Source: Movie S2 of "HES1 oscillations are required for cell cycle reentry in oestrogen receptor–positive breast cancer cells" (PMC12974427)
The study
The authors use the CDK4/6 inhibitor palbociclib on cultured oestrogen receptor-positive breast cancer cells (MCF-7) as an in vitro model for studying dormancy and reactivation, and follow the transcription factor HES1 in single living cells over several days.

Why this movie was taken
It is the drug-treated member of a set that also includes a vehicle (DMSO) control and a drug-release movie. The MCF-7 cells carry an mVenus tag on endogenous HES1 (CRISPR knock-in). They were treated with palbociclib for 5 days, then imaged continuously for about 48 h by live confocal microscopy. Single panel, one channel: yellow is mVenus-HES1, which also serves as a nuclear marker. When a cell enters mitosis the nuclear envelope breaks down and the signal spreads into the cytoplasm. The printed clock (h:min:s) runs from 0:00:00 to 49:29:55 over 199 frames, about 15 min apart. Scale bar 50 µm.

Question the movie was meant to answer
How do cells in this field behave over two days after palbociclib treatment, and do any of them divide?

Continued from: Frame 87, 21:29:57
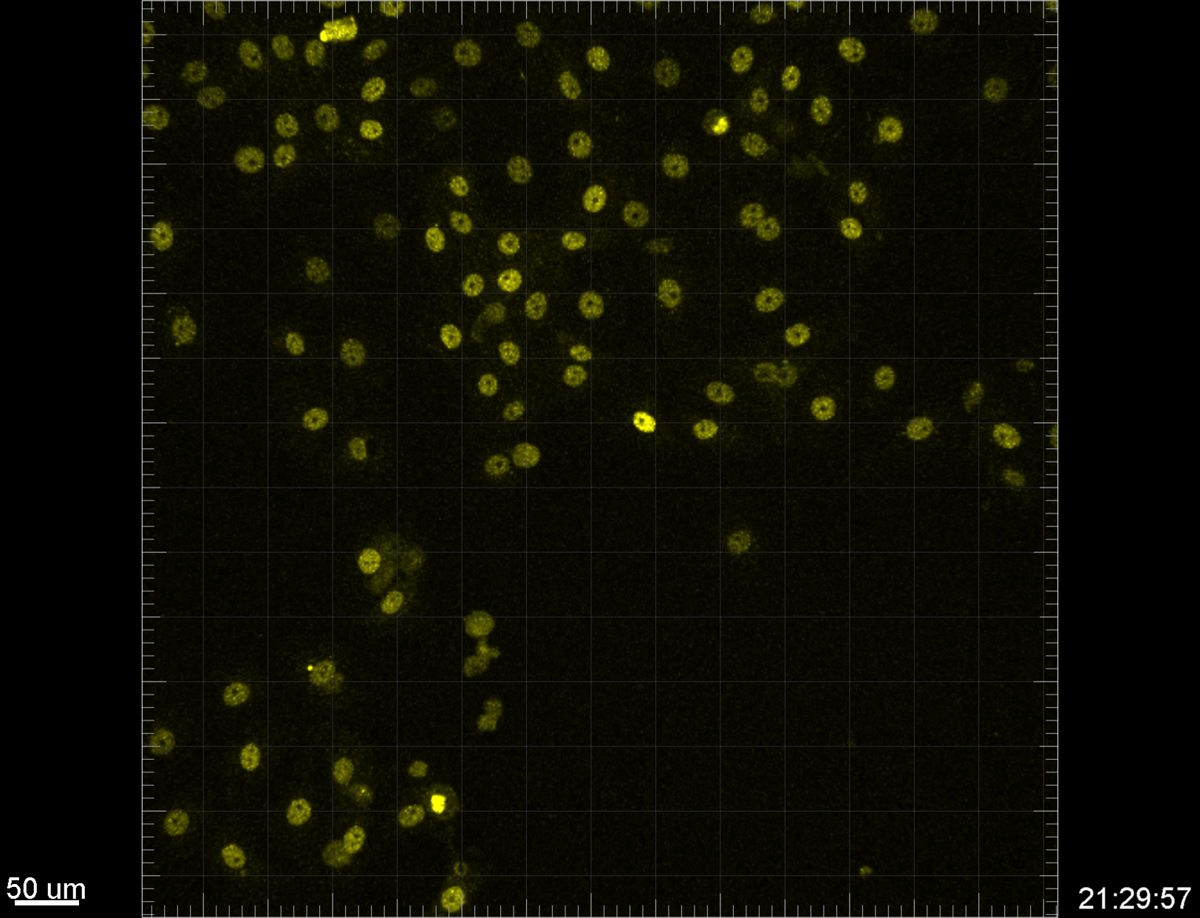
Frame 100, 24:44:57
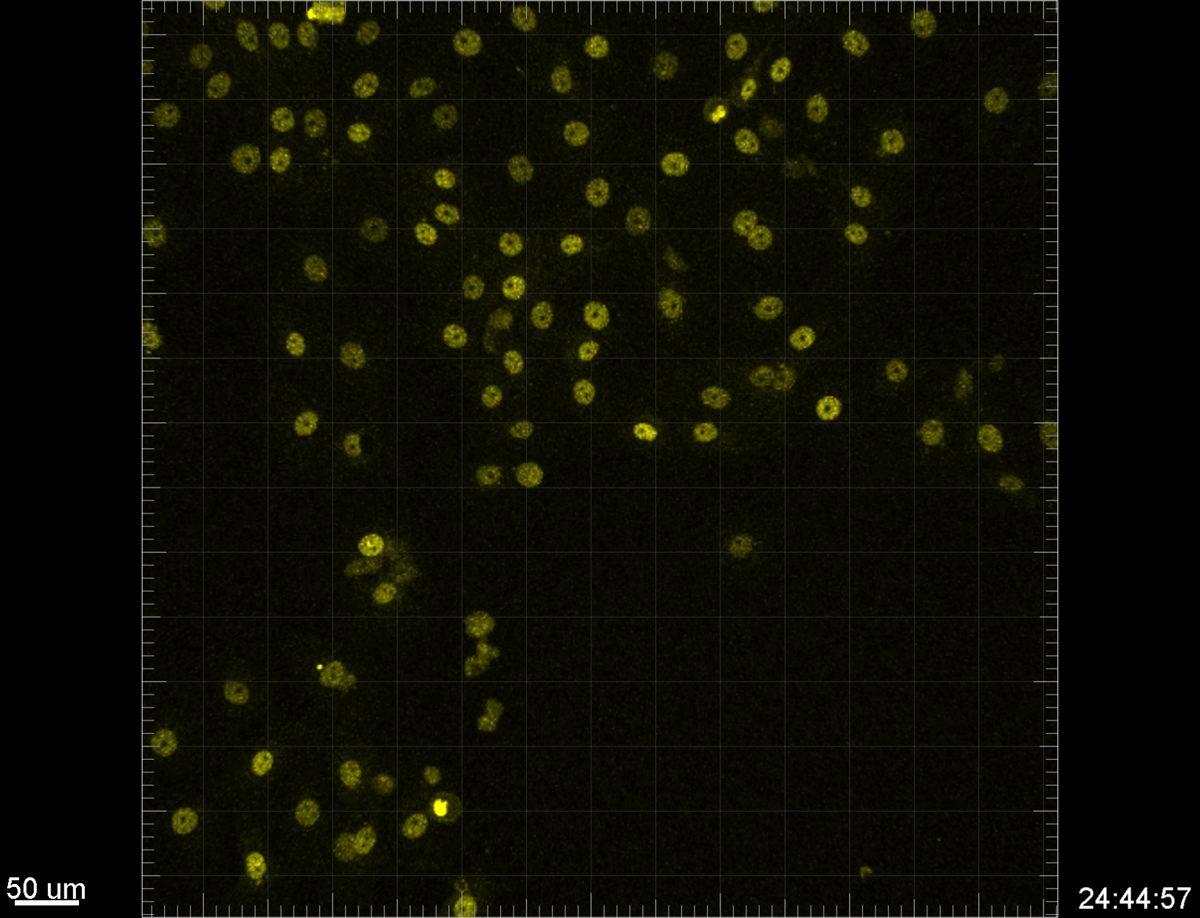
The lower-edge HES1 surge now reverses, while another arrested cell begins its own. The bright nucleus stays high until about 23:00, then fades clearly by 24:45. It keeps its outline and dark patches, so degradation outpacing synthesis is likelier than the condensation I wanted checked, although it looks somewhat flatter. Along the same edge, about 150 µm away, a nucleus gains mVenus-HES1 from around 23:00 and becomes one of the brightest, so uniform bleaching or focal drift cannot explain both.

No nucleus I can follow gives daughters. After a full day this carries weight: cycling MCF-7 cells typically double in roughly one to one and a half days, so about a hundred should have produced many mitoses. Most are probably held before S phase, though HES1 alone cannot show G1.

Two rounded cells, in the upper right and lower left, have kept compact bright cores since the movie began and still sit in a diffuse halo without splitting. A day is far longer than a normal mitosis, so death is much likelier, although prolonged mitotic arrest cannot be formally excluded.

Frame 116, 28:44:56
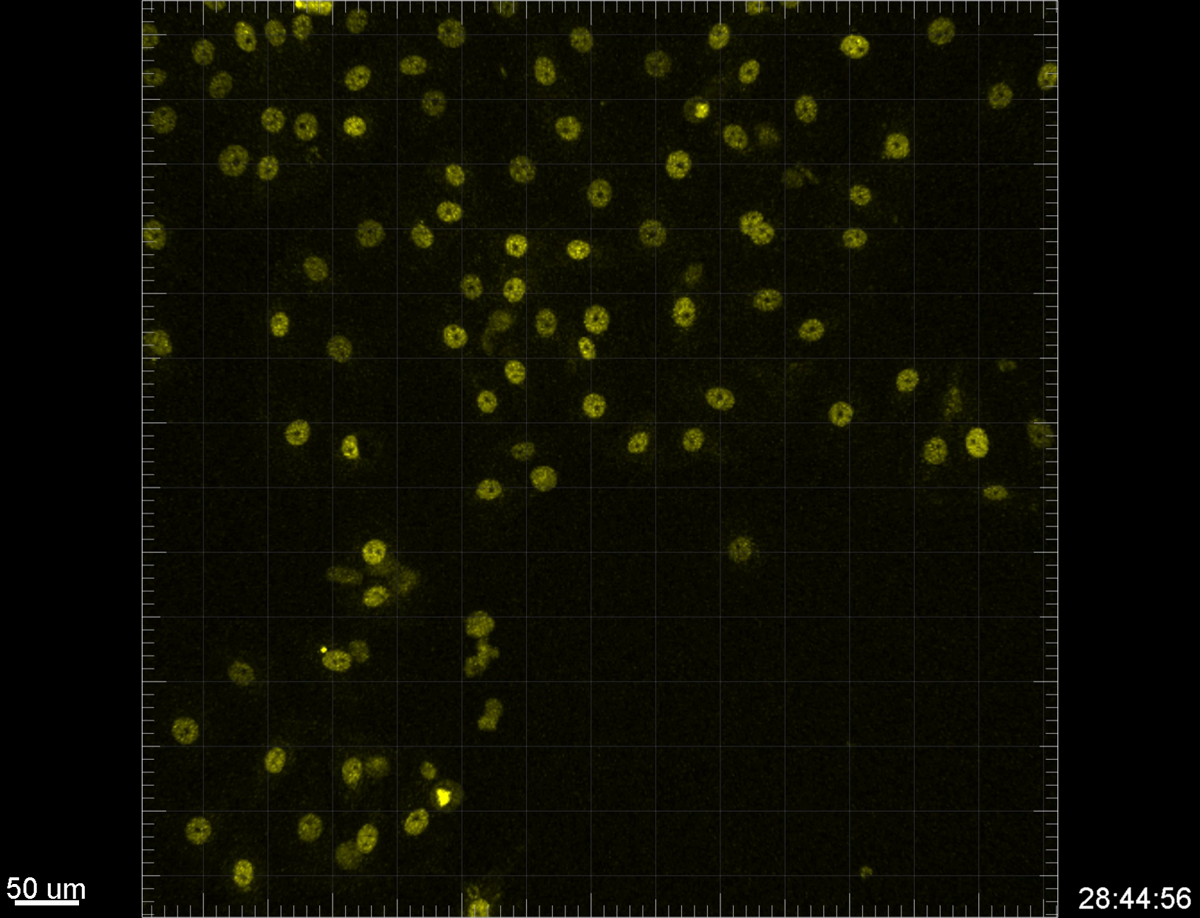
HES1 surges keep passing independently through the arrested cells. The lower-edge nucleus that surged last dims by about 26:00. The one that surged before it keeps fading as its dark patches return, which all but rules out condensation. A neighbour peaks near 26:45 and falls, while a nucleus farther right along the edge rises from about 27:30 to become the brightest there. Repeated rise-and-fall over a few hours fits bursts of synthesis cut short by self-repression and rapid turnover, though not yet a regular rhythm.

Two abrupt nuclear losses interrupt this. In the upper right, a nucleus stretches into a narrow bright form by 25:00 and is gone at 25:15, leaving a faint diffuse patch and no daughters over the next hours, which fits rupture or death. Then two touching nuclei near the lower edge, intact at 28:15, fade to a remnant at 28:30 and vanish by 28:45. Simultaneous loss could mean envelope breakdown in a binucleate cell, but rupture, detachment or death is as likely; only daughters would show division, and none is visible.

The two haloed bright-cored cells, unsplit since the movie began, further favour death over normal mitosis.

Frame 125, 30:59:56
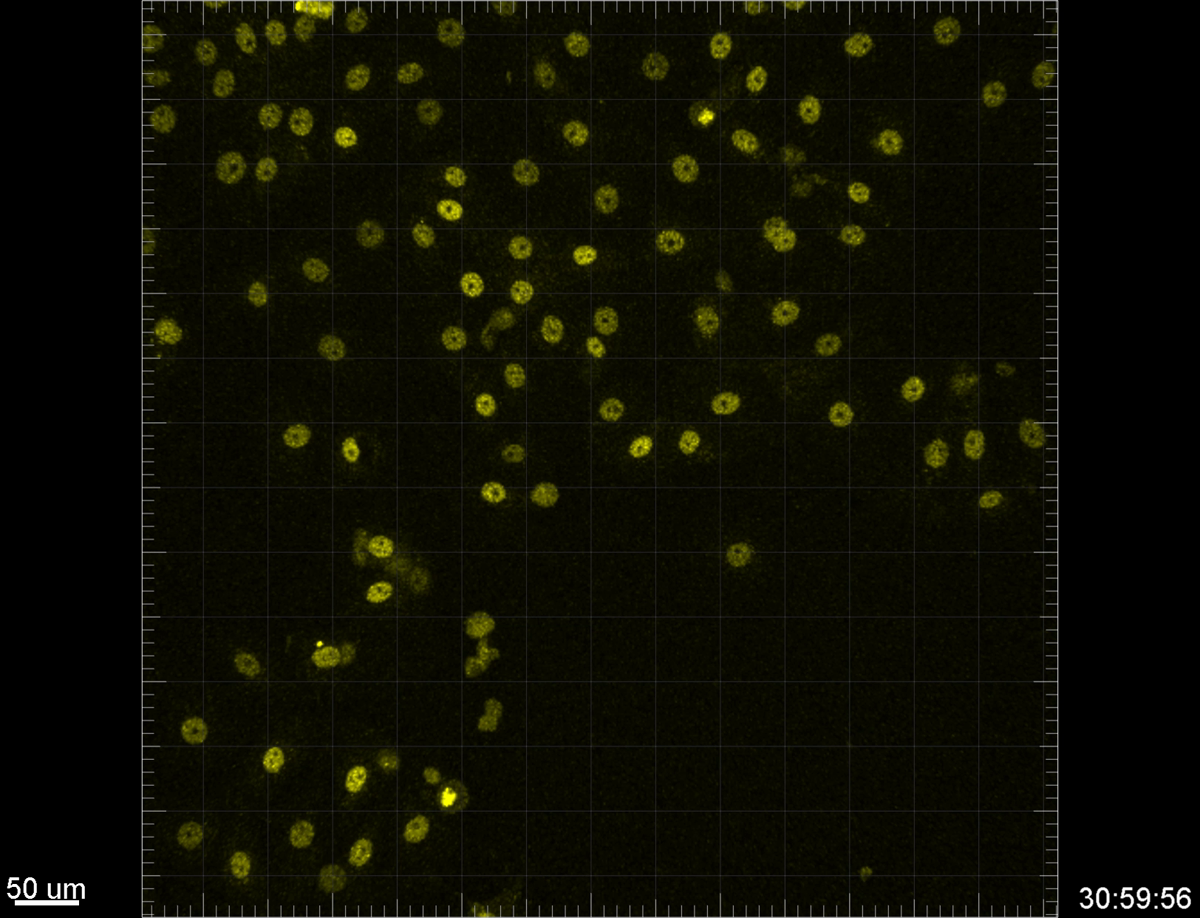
The palbociclib block still holds, while HES1 continues to pulse cell by cell. The nucleus that led at the sheet's far right stays bright until about 29:30, then falls clearly by 30:00. A lower-edge nucleus peaks around 30:00-30:30, and a dim interior nucleus climbs from about 29:30 to become one of the brightest nearby. These staggered, roughly hour-long swings again fit bursts of synthesis against rapid turnover.

No daughters appear near the lower edge where the two touching nuclei vanished. Instead a broad, very faint diffuse patch develops around their site, so spread remains of the cell probably stay there without nuclei that hold HES1. More than two hours without rounding or daughters makes nuclear rupture or death likelier than division, and the patch makes simple detachment less likely.

About half a dozen cells right of centre, including a touching pair of nuclei, shift together by roughly 15-20 µm while cells farther right hold position. This is local collective migration, probably coordinated by the cell-cell junctions that MCF-7 cells retain.

Both haloed cells, still unsplit more than thirty hours into the movie, further favour death.

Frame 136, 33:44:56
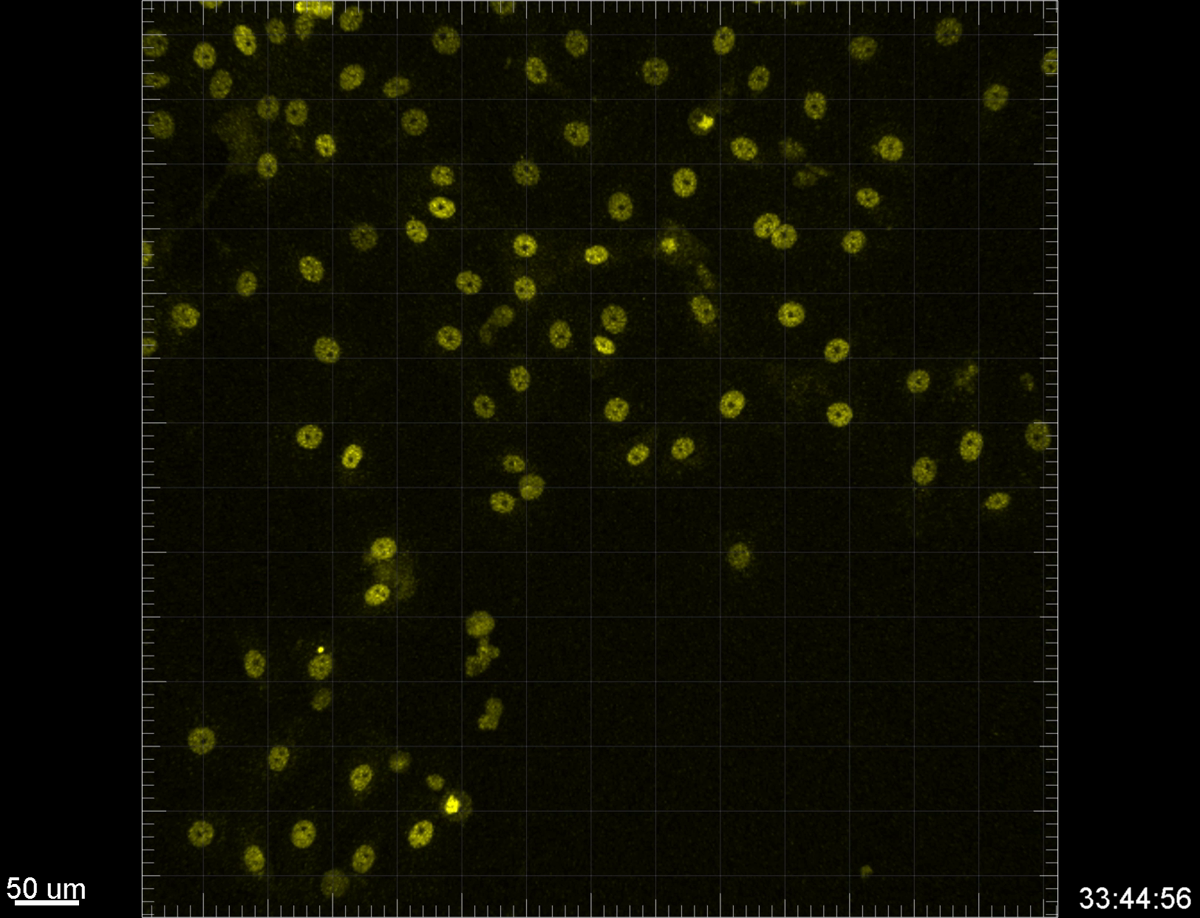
Two nuclei lose their integrity in different ways, and neither has yielded daughters yet. In the upper left, a large textured nucleus stays intact until 32:30, then disappears within about 15 minutes as diffuse mVenus-HES1 spreads thinly over a broad area. By 33:45 that signal has drawn in to a smaller, brighter and better-bounded body trailing a thin process, as a cell does when it rounds up and leaves retraction fibres. Abrupt release followed by contraction makes envelope breakdown at mitotic entry the leading reading. Rupture in a stressed cell remains possible, so daughters must be looked for.

In the upper centre, another nucleus brightens, turns ragged by about 31:45, then shrinks to a bright core amid diffuse signal. That slower collapse better fits condensation and death.

Elsewhere, arrest and independent HES1 regulation continue: a small central nucleus brightens from about 32:30, while nuclei to its left and below dim. Two lower-edge nuclei draw together, and an overlapping pair in the lower left comes apart, both by cell movement.

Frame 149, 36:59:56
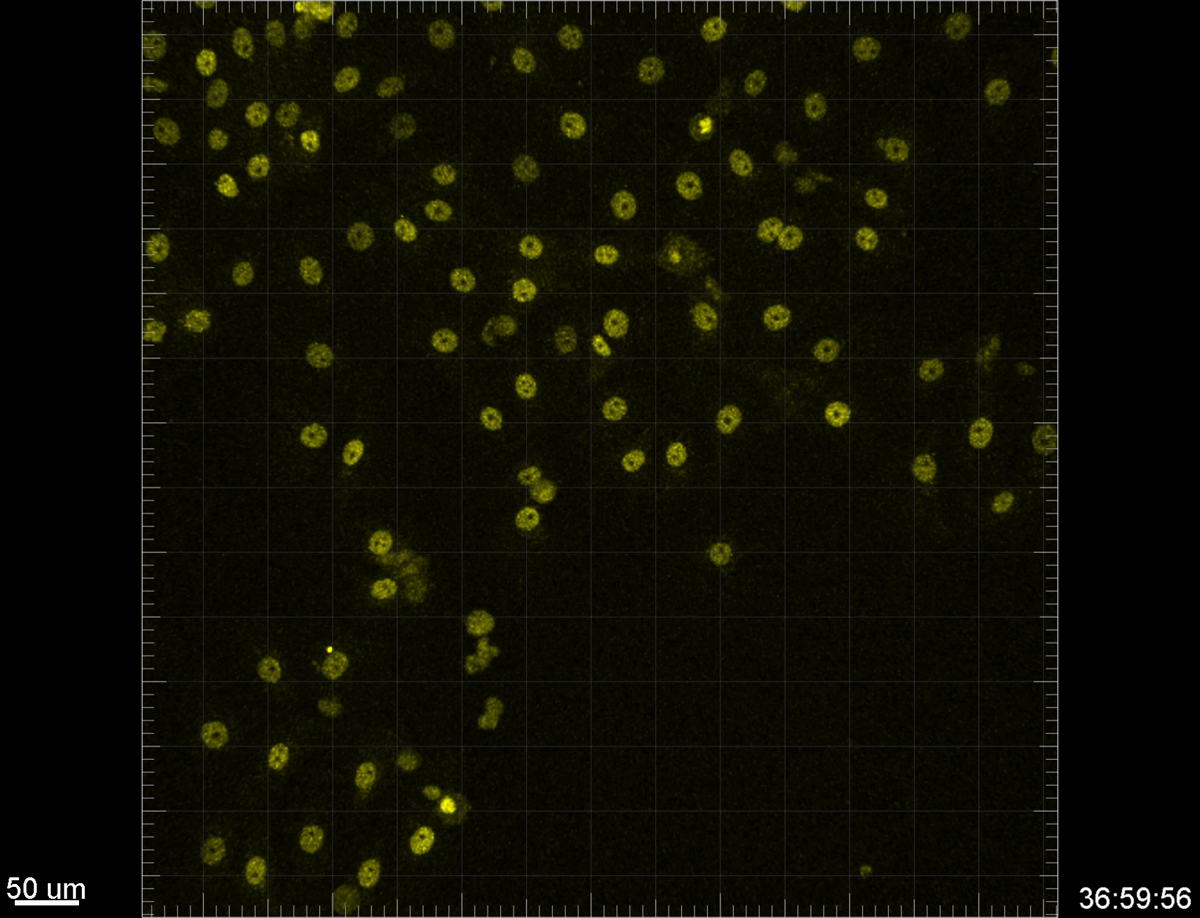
One cell has escaped the palbociclib block and divided, the first division here. In the upper-left cell whose nucleus dissolved around 32:45, the diffuse mVenus-HES1 gives way to two faint small nuclei by 34:15, about 28 µm apart. They are compact and clear by 34:45 and lie about 37 µm apart at 37:00. Because both condense out of the same cell's diffuse signal while the surrounding nuclei stay in place, they are daughters rather than migrants. Envelope breakdown to nuclear re-formation took about an hour and a half, an ordinary pace, so once past the block this cell's mitosis ran without obvious delay. Escape probably needed residual CDK4/6 activity or CDK2-driven RB inactivation. The lower daughter becomes brighter, perhaps from differing HES1 recovery or focal depth.

Most cells remain arrested and keep pulsing HES1. A lower-edge nucleus rises from 34:15, peaks around 34:45-35:45 and relaxes by 37:00, while a central nucleus dims. The collapsed upper-centre nucleus keeps its diffuse halo without forming daughters, still favouring death.

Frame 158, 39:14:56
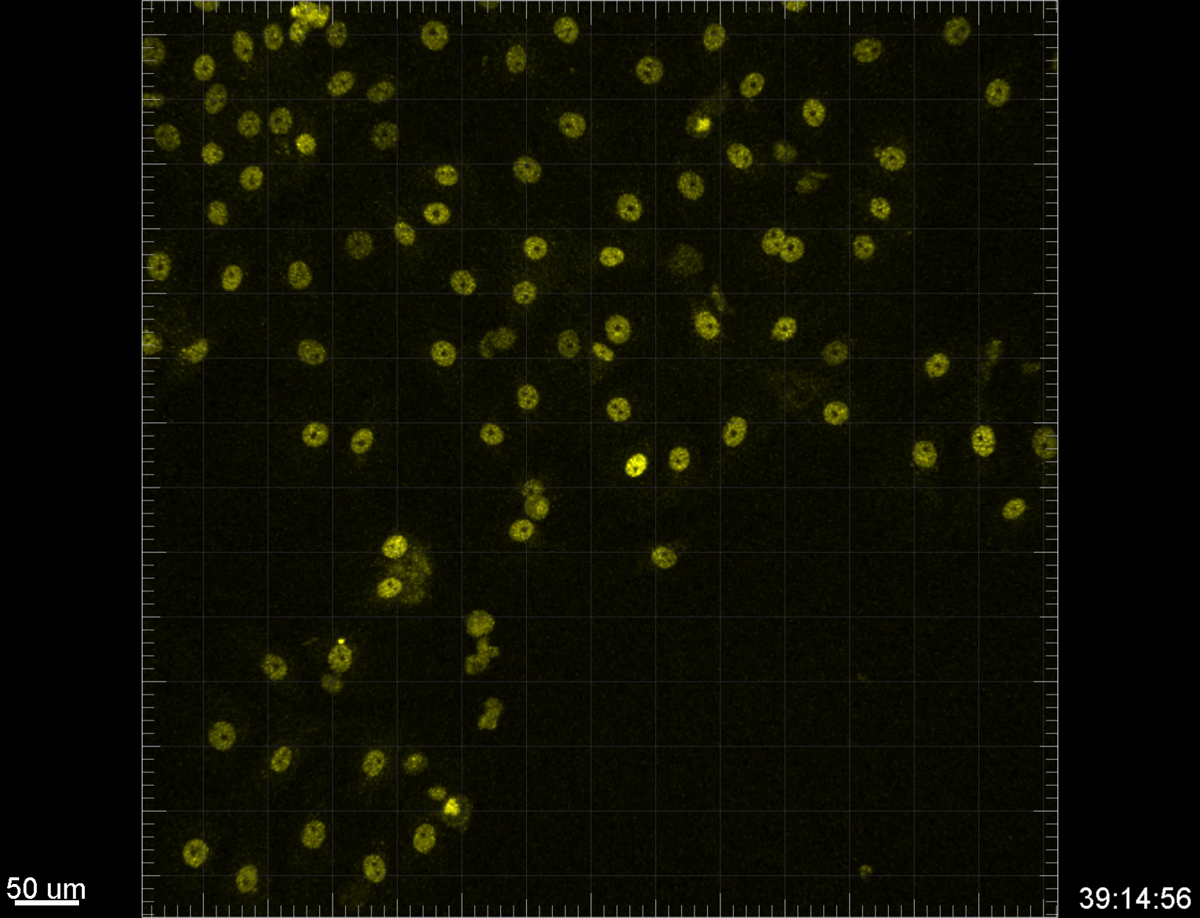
The two daughters are settling back into interphase. Both upper-left nuclei persist as separate, textured ovals, now about 45 µm apart. The brighter lower one fades towards its sister's level, so their earlier mismatch was temporary, through HES1 turnover or focal depth. I see no second division.

Elsewhere, HES1 regulation still runs out of step. The lower-edge nucleus that peaked near 35:30 climbs again from about 38:00 to become the field's brightest ordinary nucleus by 39:00, its outline still sharp, as another farther right peaks around 37:45 and fades over the next hour. That fits synthesis bursts against rapid degradation rather than a field-wide change.

The upper-centre cell that collapsed around 31:45 loses its bright core at 37:15, between one frame and the next. No daughters appear; a dim, rounded body of about nuclear size with even signal takes its place by 38:00 and stays single. Loss of the condensed core from a dying cell is likely, and exit from a failed mitosis is possible but unsupported. Meanwhile, the isolated cell in the gap crawls about 45 µm, its nucleus narrowing briefly before rounding out, so a block on proliferation still spares motility.

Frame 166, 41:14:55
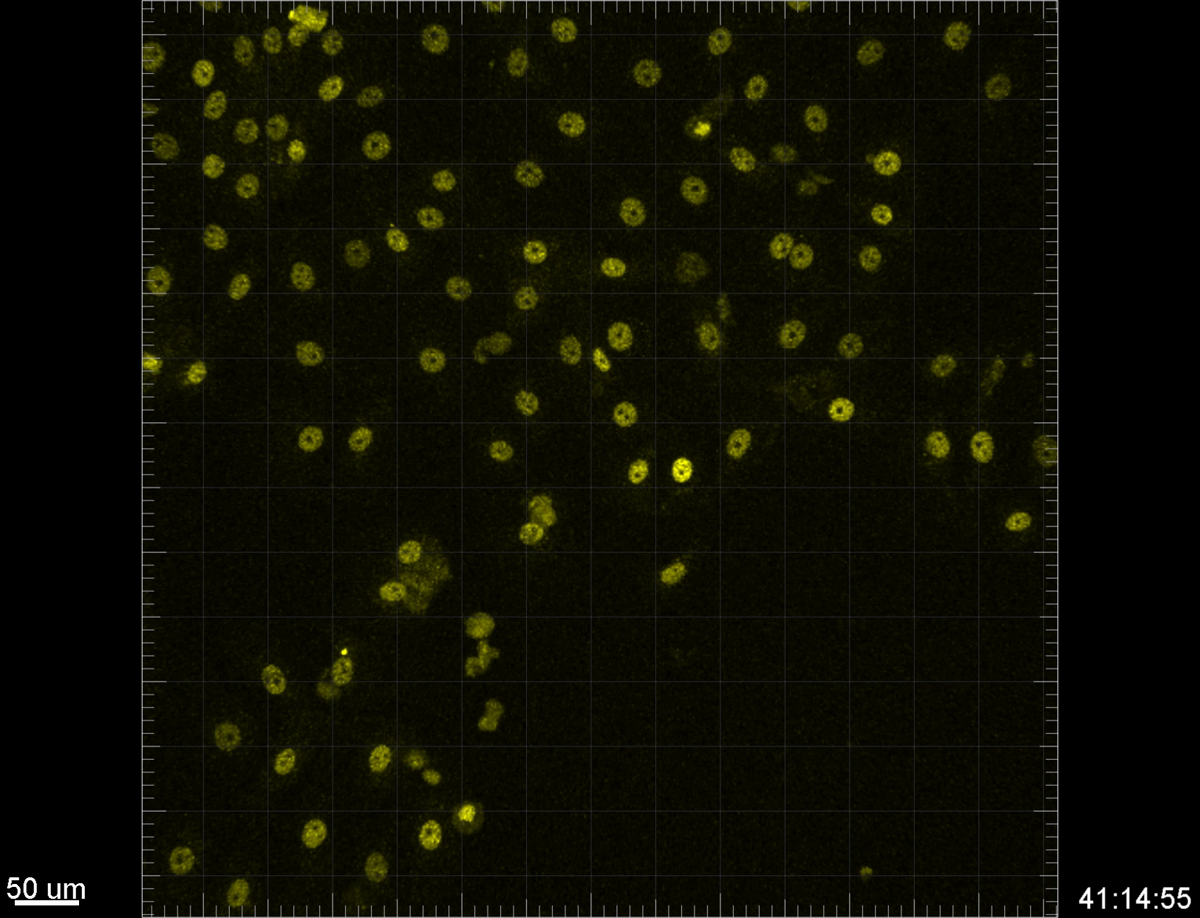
HES1 surges pass between two neighbouring arrested cells on the lower edge. The nucleus that was brightest stays high until about 40:00, then fades towards an ordinary level from 41:00, while its neighbour about 35 µm away climbs from around 40:15 to become the field's brightest by 41:00. Both keep their oval outlines and dark patches, so synthesis and degradation fit better than mitosis or death, and opposite changes so close together rule out a focus or illumination shift. Notch signalling between touching cells could in principle drive alternation, but this pair rose nearly together around 30:00 and again around 35:30-36:00, so independent bursts fit better. Another nucleus farther right rises from about 40:15.

The palbociclib block otherwise holds, as I see no second division. One small central nucleus narrows into a bright, elongated form and remains so. Its signal stays largely confined, so squeezing or early condensation is likelier than mitosis. The two haloed cells still produce no daughters, and the isolated cell in the gap creeps about 15 µm as its nucleus elongates, again showing motility without proliferation.

